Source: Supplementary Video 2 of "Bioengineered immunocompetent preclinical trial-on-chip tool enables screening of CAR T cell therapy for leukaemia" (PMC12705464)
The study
The authors build a microfluidic chip modelling human leukaemic bone marrow, with self-assembled vessels, stromal and immune cells and leukaemia cells in a fibrin gel. They add human anti-CD19 CAR T cells through the central sinus, which connects to the vessels, and follow how the T cells behave.

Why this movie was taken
It is one of several live recordings of individual CAR T cells in the chip. It is a single-panel 2D fluorescence time-lapse. Red: T cells, labelled with DiD dye. Green: Reh B-ALL leukaemia cells expressing GFP. Blue: vessels formed by endothelial cells (HUVECs), shown in false colour. For this type of recording, the methods describe imaging of the medullary cavity region 2-4 days after T cell infusion, with a 20x objective, every 5 min for 12 h; some tracking was done every 30 s for 4 h. Which interval applies to this file is not stated. No clock or scale bar is visible in the frames supplied.

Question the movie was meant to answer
Where are the T cells relative to the vessel and the leukaemia cells, and do their positions and shapes change over time?

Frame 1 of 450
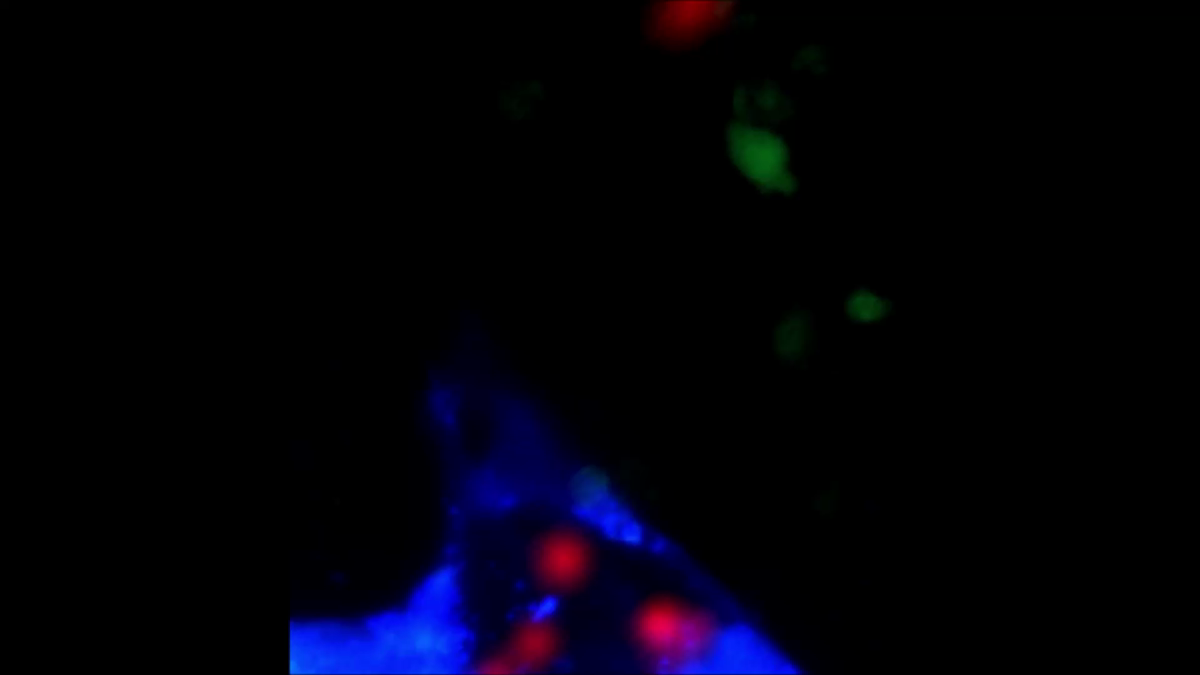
The chip rebuilds the route a CAR T cell must take in leukaemic marrow: through an endothelial vessel, across its wall, then through fibrin to CD19-bearing Reh cells. In other vascular beds, T cells leave by adhering through integrins to endothelial ICAM-1 and VCAM-1, flattening and crawling, then squeezing through the wall. In the gel they migrate amoeboidly until the CAR binds CD19, when they typically stop, form a synapse and release perforin and granzymes. The recording tests how far individual T cells get along this path.

At the start, most T cells in view are still associated with the vessel. A small group of DiD-labelled cells lies within the outline of a tapering endothelial segment, in the dark space between its brighter walls, so they are probably in the lumen, though a single 2D view cannot exclude cells above or below it. They look round rather than polarised, which suggests they are not crawling strongly, but blur softens their outlines. Another T cell is already well outside the vessel, near the brightest, elongated leukaemia cell but with no clear contact. The other Reh cells are scattered in the surrounding matrix, and one faint one overlaps the vessel wall. No killing or transmigration can be judged yet.

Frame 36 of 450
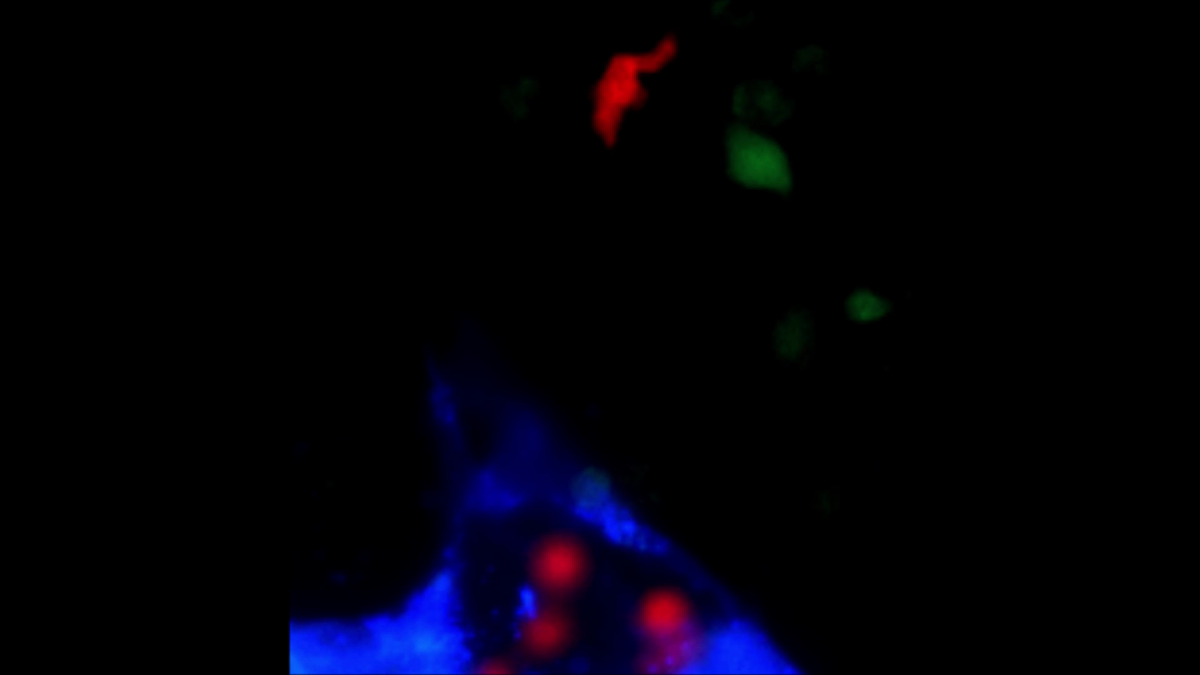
The T cell outside the vessel is now migrating through the gel in an amoeboid way, while most of those within the vessel outline stay put. It first sends a thin, knob-tipped process ahead of its body. The front then thickens, swings sideways and turns back toward the vessel side, leaving a narrow tail behind. Probably actin polymerisation drives the probing front through gaps in the fibrin, and myosin II contraction pulls the body and tail after it. The cell also sharpens, so it has probably moved into the focal plane.

It moves about two round T-cell widths but gets no closer to the brightest Reh cell, so this looks like searching rather than homing or synapse formation. That Reh cell draws in its pointed end and becomes more compact while keeping its GFP signal; without contact, this is not evidence of killing. Most T cells within the vessel outline remain round and shift only slightly, which fits weak attachment or confinement. A dimmer one partly behind the cell nearest the side wall is more mobile: it shifts back and forth over the edge of the endothelium but does not cross it.

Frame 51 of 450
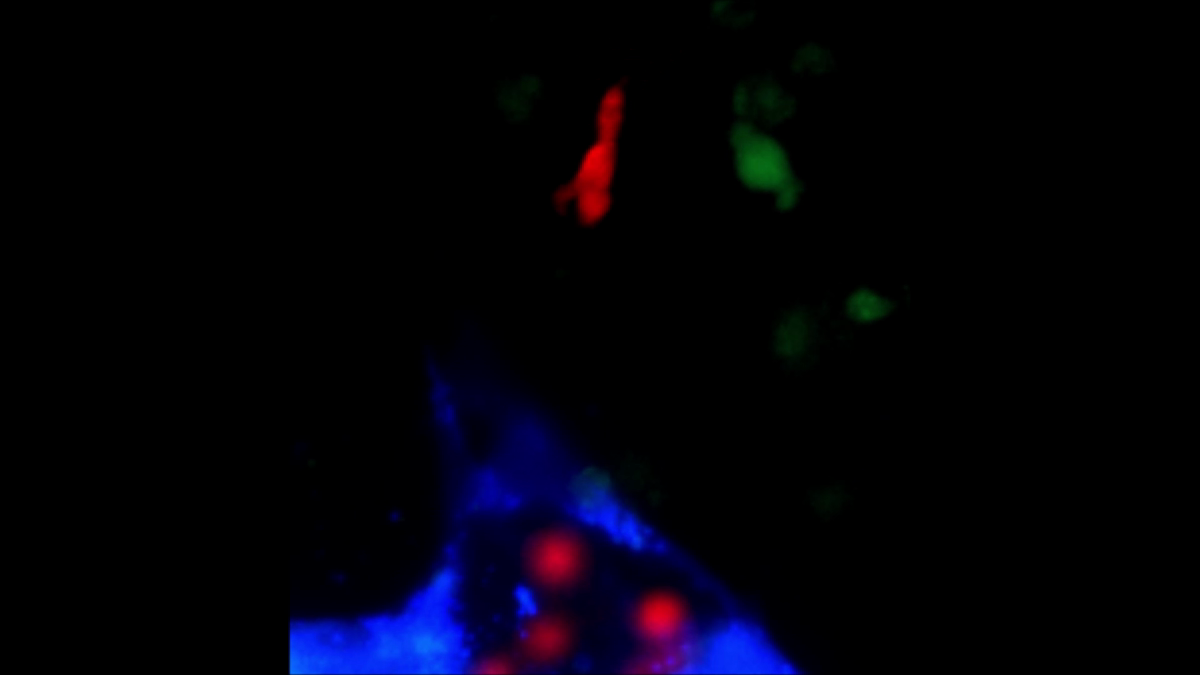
The migrating T cell is now making a straight run back toward the vessel, and its path takes it past the brightest Reh cell rather than to it. Its front advances by nearly two round T-cell widths while the hooked tail straightens and is drawn in more slowly, so the body stretches into a narrow, beaded cord. The constrictions probably mark places where the nucleus and cytoplasm squeeze through tight gaps in the fibrin. The front then forks, with a blunt main lobe and a thin side process, as if two actin-driven protrusions were testing alternative paths. In confined leukocytes, one such branch usually wins and the other is withdrawn.

The brightest Reh cell pushes out a small knob on the side away from the T cell and keeps its GFP signal. Without contact, this is probably its own cortical activity rather than injury. Most T cells within the vessel outline remain round and nearly stationary; the dimmer one at the side wall slides a little deeper along it, and none crosses.

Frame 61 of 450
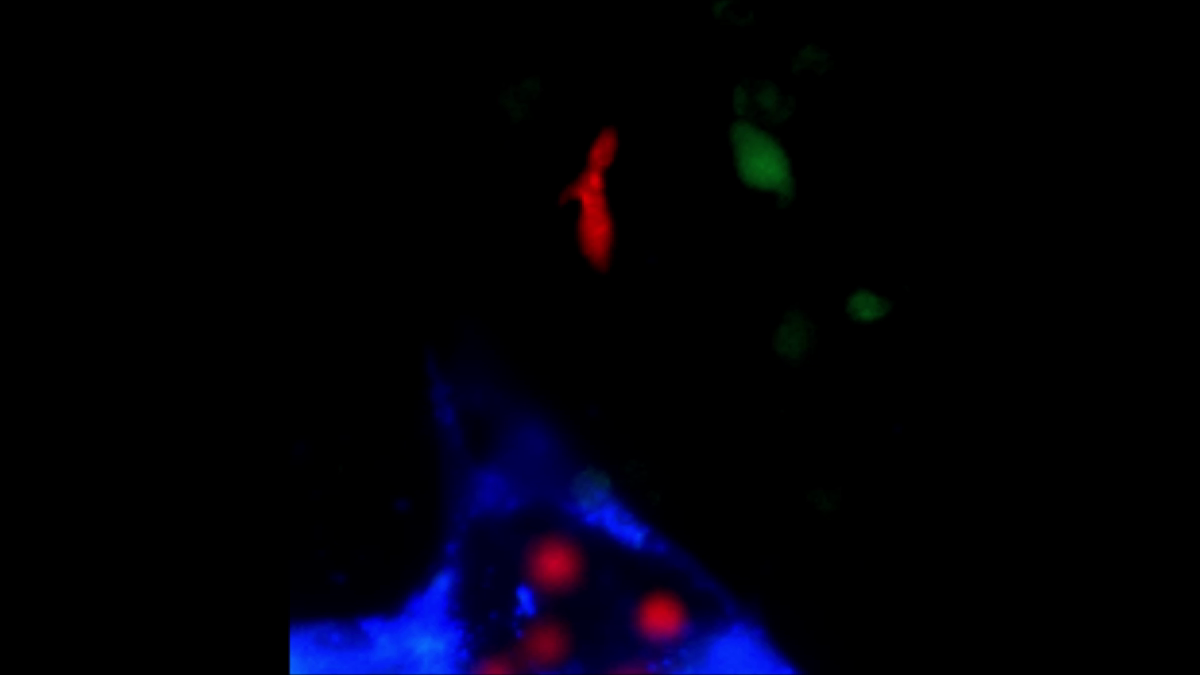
The migrating T cell settles the competition between its two fronts. The side process first grows and splits in two while the main lobe advances only a little. The process then shrinks to a thin spike as the main lobe surges toward the vessel and takes up much of the cell's volume. This supports the earlier idea that one branch wins, probably because actin and contractile flow concentrate in the path that admits the bulk of the cell. The fork hardly moves while the cell slides past it, as if caught at a fixed junction in the fibrin. The tail shortens throughout, most quickly while the front is slow, so front and rear advance in alternation.

The brightest Reh cell largely withdraws its knob and keeps its GFP signal, which fits reversible cortical activity without T-cell contact. The T cells within the vessel outline stay round. One near the wall largely leaves the field or focal plane, without visibly crossing the wall.

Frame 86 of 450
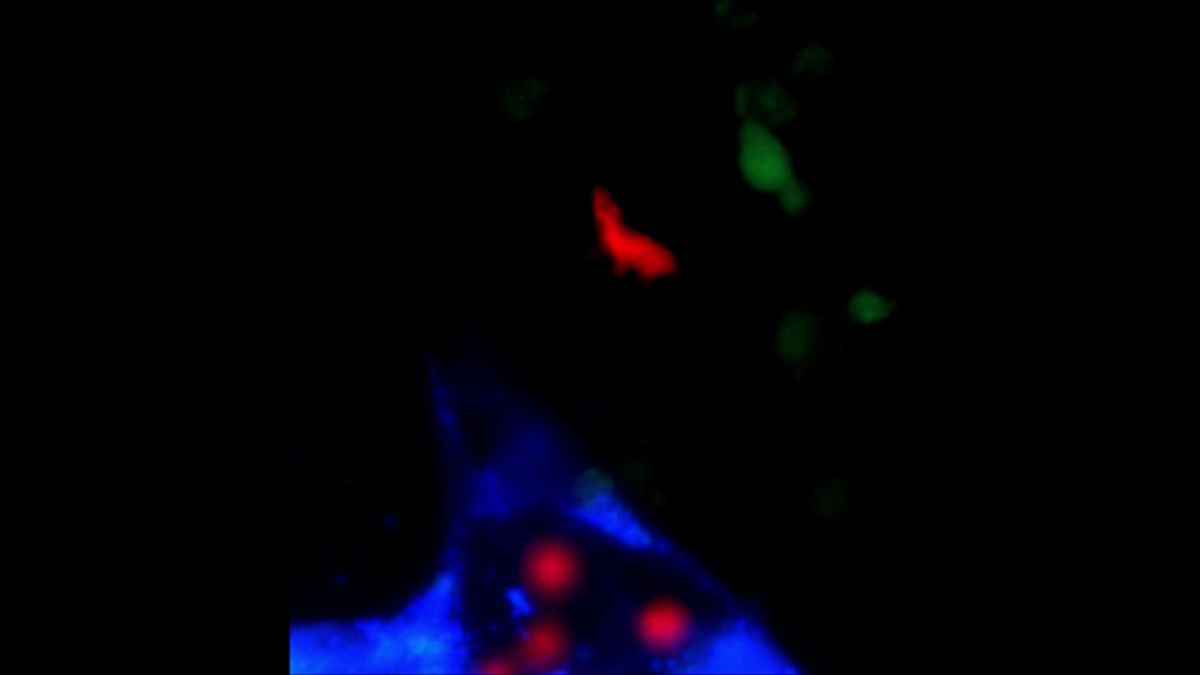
The migrating T cell gives up its straight run toward the vessel and steers by trial and error. It withdraws the last of the losing side spike and gathers volume into a blunt front. It then pushes a lobe toward the Reh side, retracts it, and swells into a pear shape whose blurred front may be probing out of the focal plane. A second lobe on the Reh side holds, and the body flows into it, leaving the cell bent with short spikes along its vessel-facing edge. The front gains little ground toward the vessel while the tail keeps drawing in, so the rear catches up during the turn.

The new front points roughly toward two dimmer Reh cells, but a gap of nearly three round T-cell widths remains; one turn cannot separate chemotaxis from fibrin guidance or random search. The brightest Reh cell re-extends its knob at the same pole, still uncontacted and GFP-positive, supporting intrinsic cortical activity. The T cells within the vessel outline remain round and nearly stationary.

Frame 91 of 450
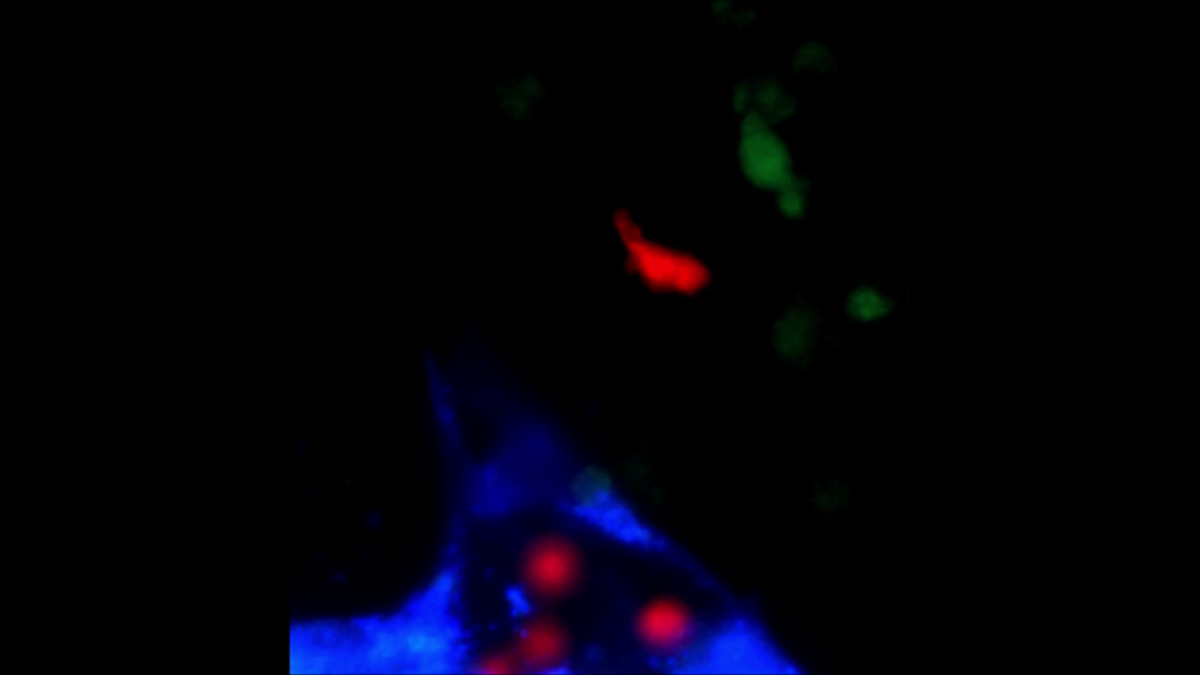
The migrating T cell moves off along its new path in one quick step toward the Reh side. Its blunt front and its tail each advance by roughly three-quarters of a round T cell's width, so the whole cell shifts by nearly one width between two successive images. Most of the cell's volume flows past the bend into a thick, slightly two-lobed front, leaving a thin, dimmer tail. This is probably a uropod squeezed by myosin II. The spikes on the vessel-facing edge are mostly withdrawn, leaving a stub near the tail base, as expected when one protrusion dominates. With only a before and an after image, the order of front and rear movement cannot be told.

The T cell is closer to the two dimmer Reh cells, but a gap of about two round T-cell widths remains, and one step does not show chemotaxis. The brightest Reh cell's knob becomes more distinct on a narrower neck, with a faint bulge beside it, and its opposite end narrows. It stays GFP-positive and uncontacted, so this still looks like cortical activity, not killing. The T cells within the vessel outline remain round and stationary.

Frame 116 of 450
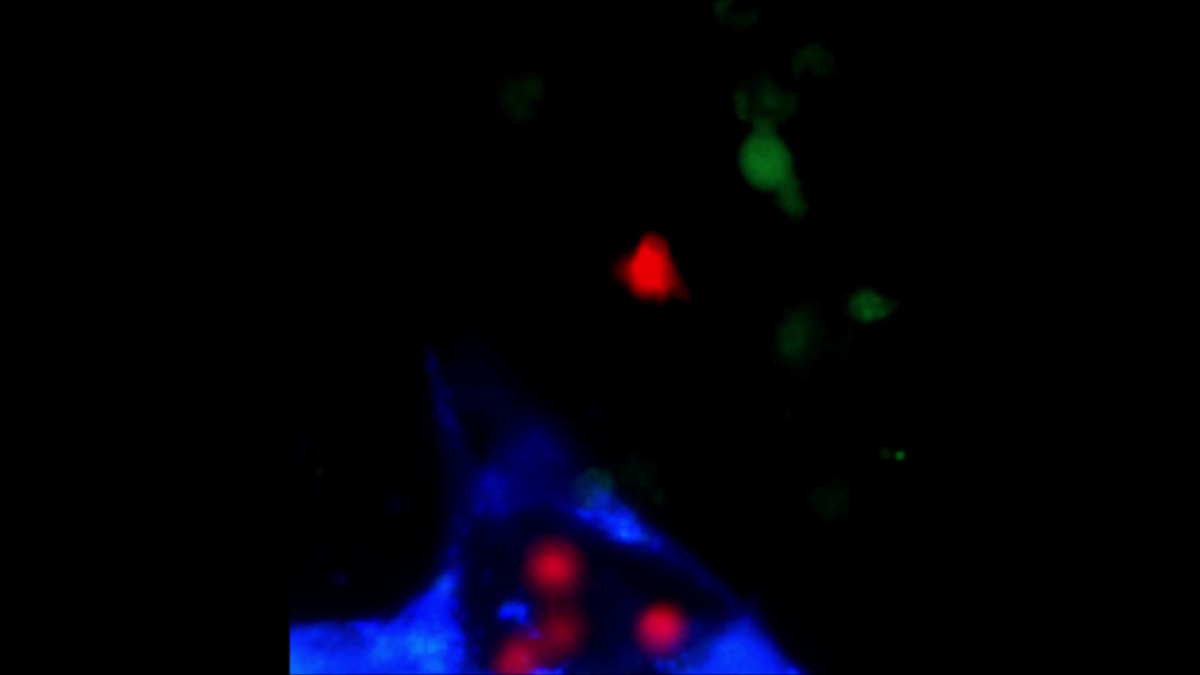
The migrating T cell abandons the path toward the two dimmer Reh cells and stops to repolarise. Its leading front collapses first, as the body gathers into a pear shape, and the old tail then shortens and thickens into a blunt lobe. A fresh process on the vessel side bends the cell into a crescent, then shrinks. The cell ends compact, with faint protrusions on opposite sides and a net displacement of only about a third of a round T cell's width. Probably no actin-rich front is dominant while myosin II rounds the body. With no Reh contact, this looks like a pause in searching rather than a synaptic stop, and it weakens the case for homing to those cells.

The brightest Reh cell broadens its knob into a taper and reshapes its opposite end, still GFP-positive and uncontacted. Within the vessel outline, two T cells shift together by less than a cell width but stay round, suggesting passive displacement rather than crawling; none crosses the wall.

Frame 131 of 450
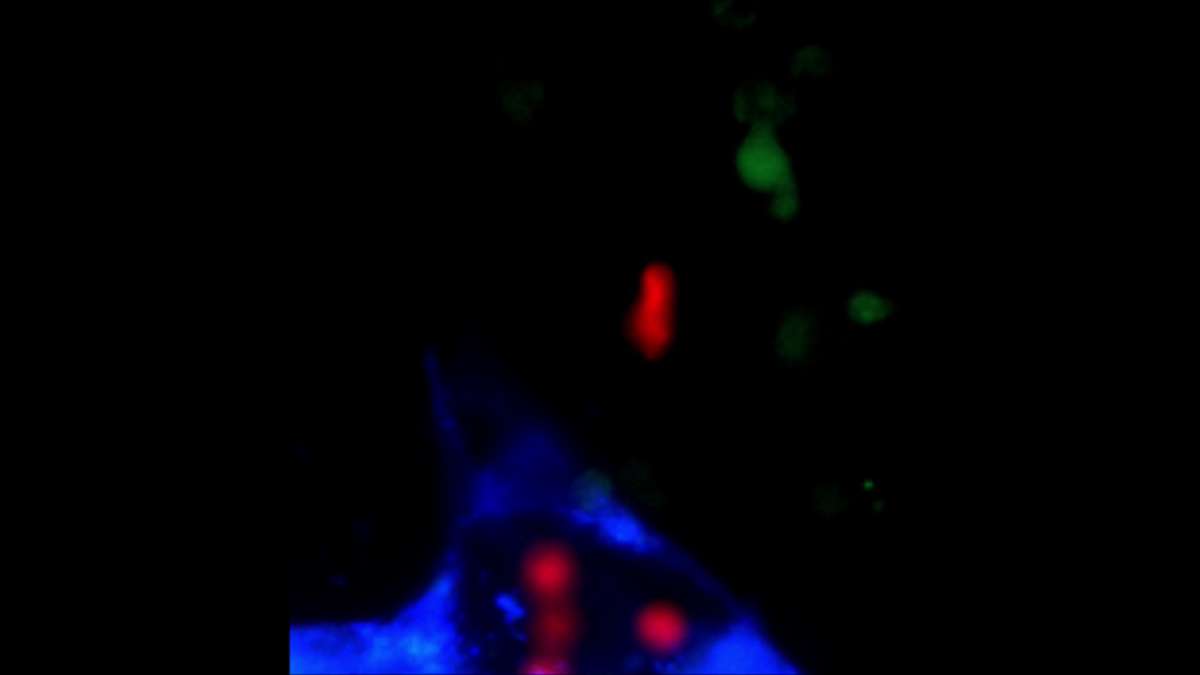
The migrating T cell ends its pause and repolarises toward the vessel, which supports reading the stop as a break in searching rather than a killing synapse. It first withdraws the opposing side processes and broadens on its vessel side. A blunt, dimmer front then surges ahead while the brighter rear lags, before both ends advance by similar amounts. Overall the front gains about one round T cell's width and the rear about half that. Actin-driven protrusion probably leads, with rear contraction following. The waist and small side bulge suggest squeezing through a fibrin gap, perhaps with another path being tested. This reversal further weakens the case for homing to the dimmer Reh cells, which it does not approach.

The brightest Reh cell rounds its taper into a knob on a neck, still GFP-positive and uncontacted. Within the vessel outline, the lowest T cell shifts sideways early and partly leaves the field. The others stay round and nearly stationary, and none crosses the wall.

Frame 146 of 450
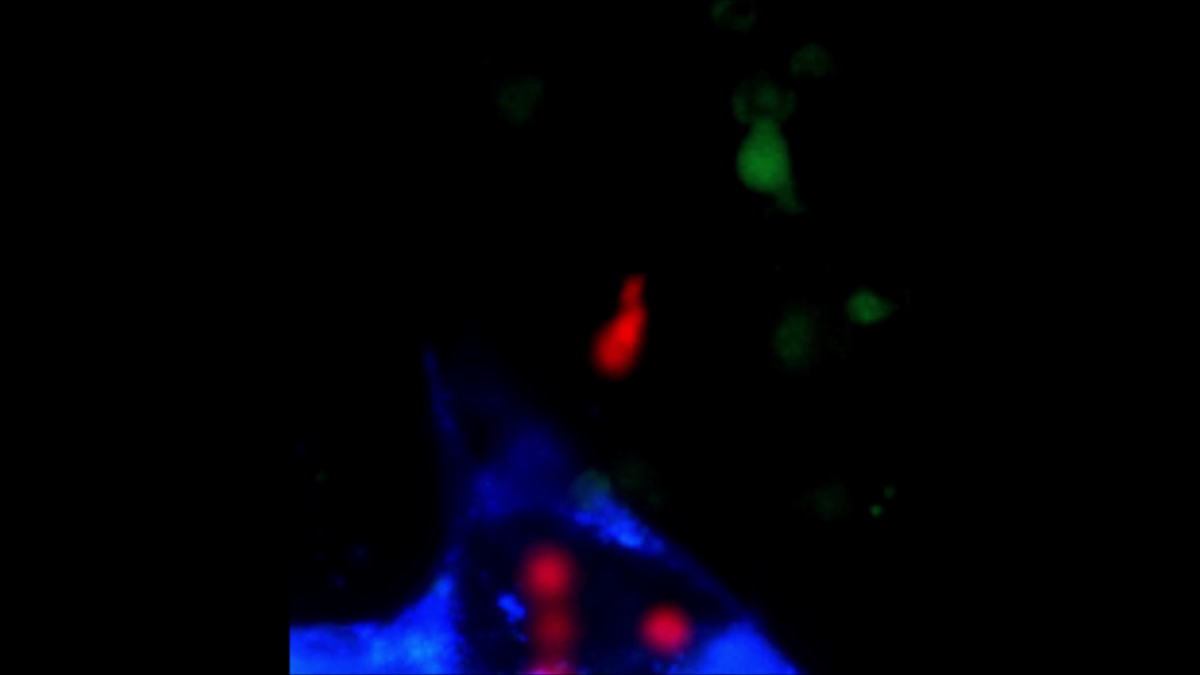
The migrating T cell keeps its new polarity and carries most of its volume forward. Its front first extends into a dim, blunt lobe, then a pointed tip, while the rear lags and a waist forms between them. The tip then draws back and the front swings sideways toward the tapered end of the vessel, filling into a broad club that trails a thin, bent tail. Overall the cell moves by nearly one round T cell's width. Probably myosin II squeezes the contents through a narrow fibrin gap into the actin-driven front; the late swing may test a second path. A gap wider than a round T cell still separates it from the vessel, so this is not yet contact or re-entry.

The brightest Reh cell withdraws its knob to a thin taper, again uncontacted and GFP-positive, consistent with reversible cortical activity. Within the vessel outline the T cells stay round; the one nearest the wall shifts only slightly, and none visibly crosses.

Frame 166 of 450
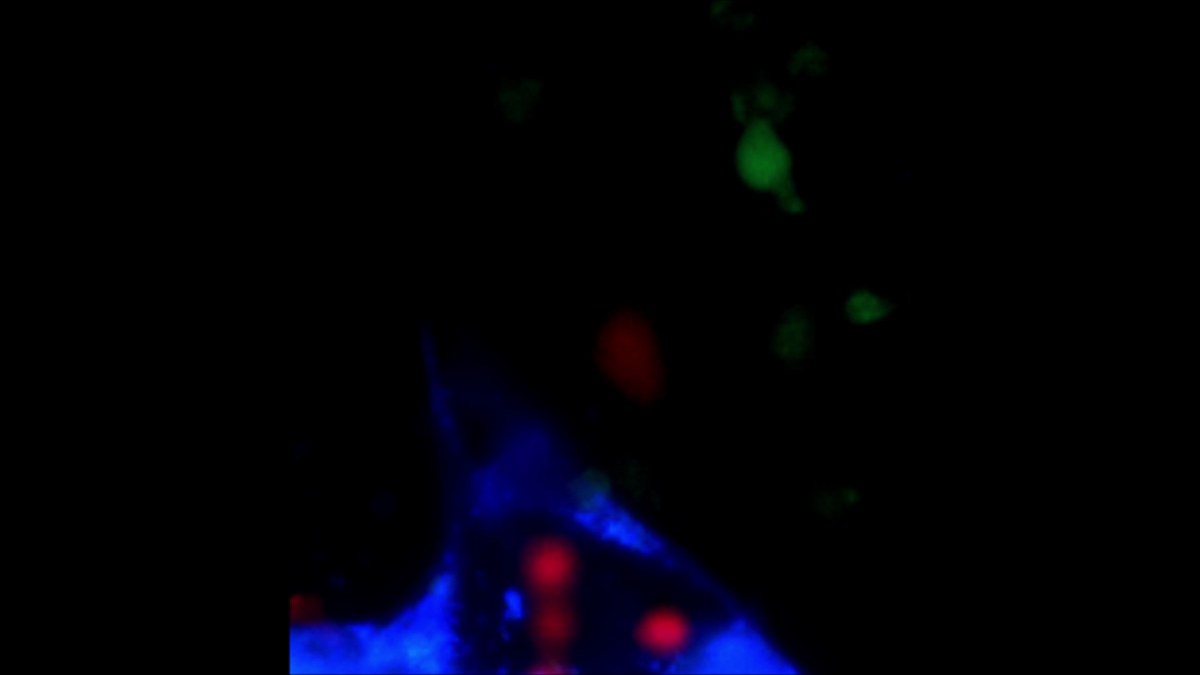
The migrating T cell drops its latest path and then probably leaves the focal plane, so its search now runs through the depth of the gel. The club facing the vessel's tapered end shrinks to a stub while a sharper lobe grows on the Reh-facing side of the front. That lobe becomes a dimmer taper as volume gathers mid-body. The whole cell then fades to less than a third of its earlier peak signal and blurs into a broad oval with little sideways displacement. The T cells in the vessel outline keep most of their DiD signal, so axial movement explains this better than bleaching; rounding or death is not shown.

A second DiD-labelled cell appears faintly at the field edge, beside the vessel's outer border. Its origin is unseen, so this is not evidence of transmigration. The T cells in the vessel outline stay round, shifting only slightly. The brightest Reh cell forms a small knob on its taper, still uncontacted and GFP-positive.

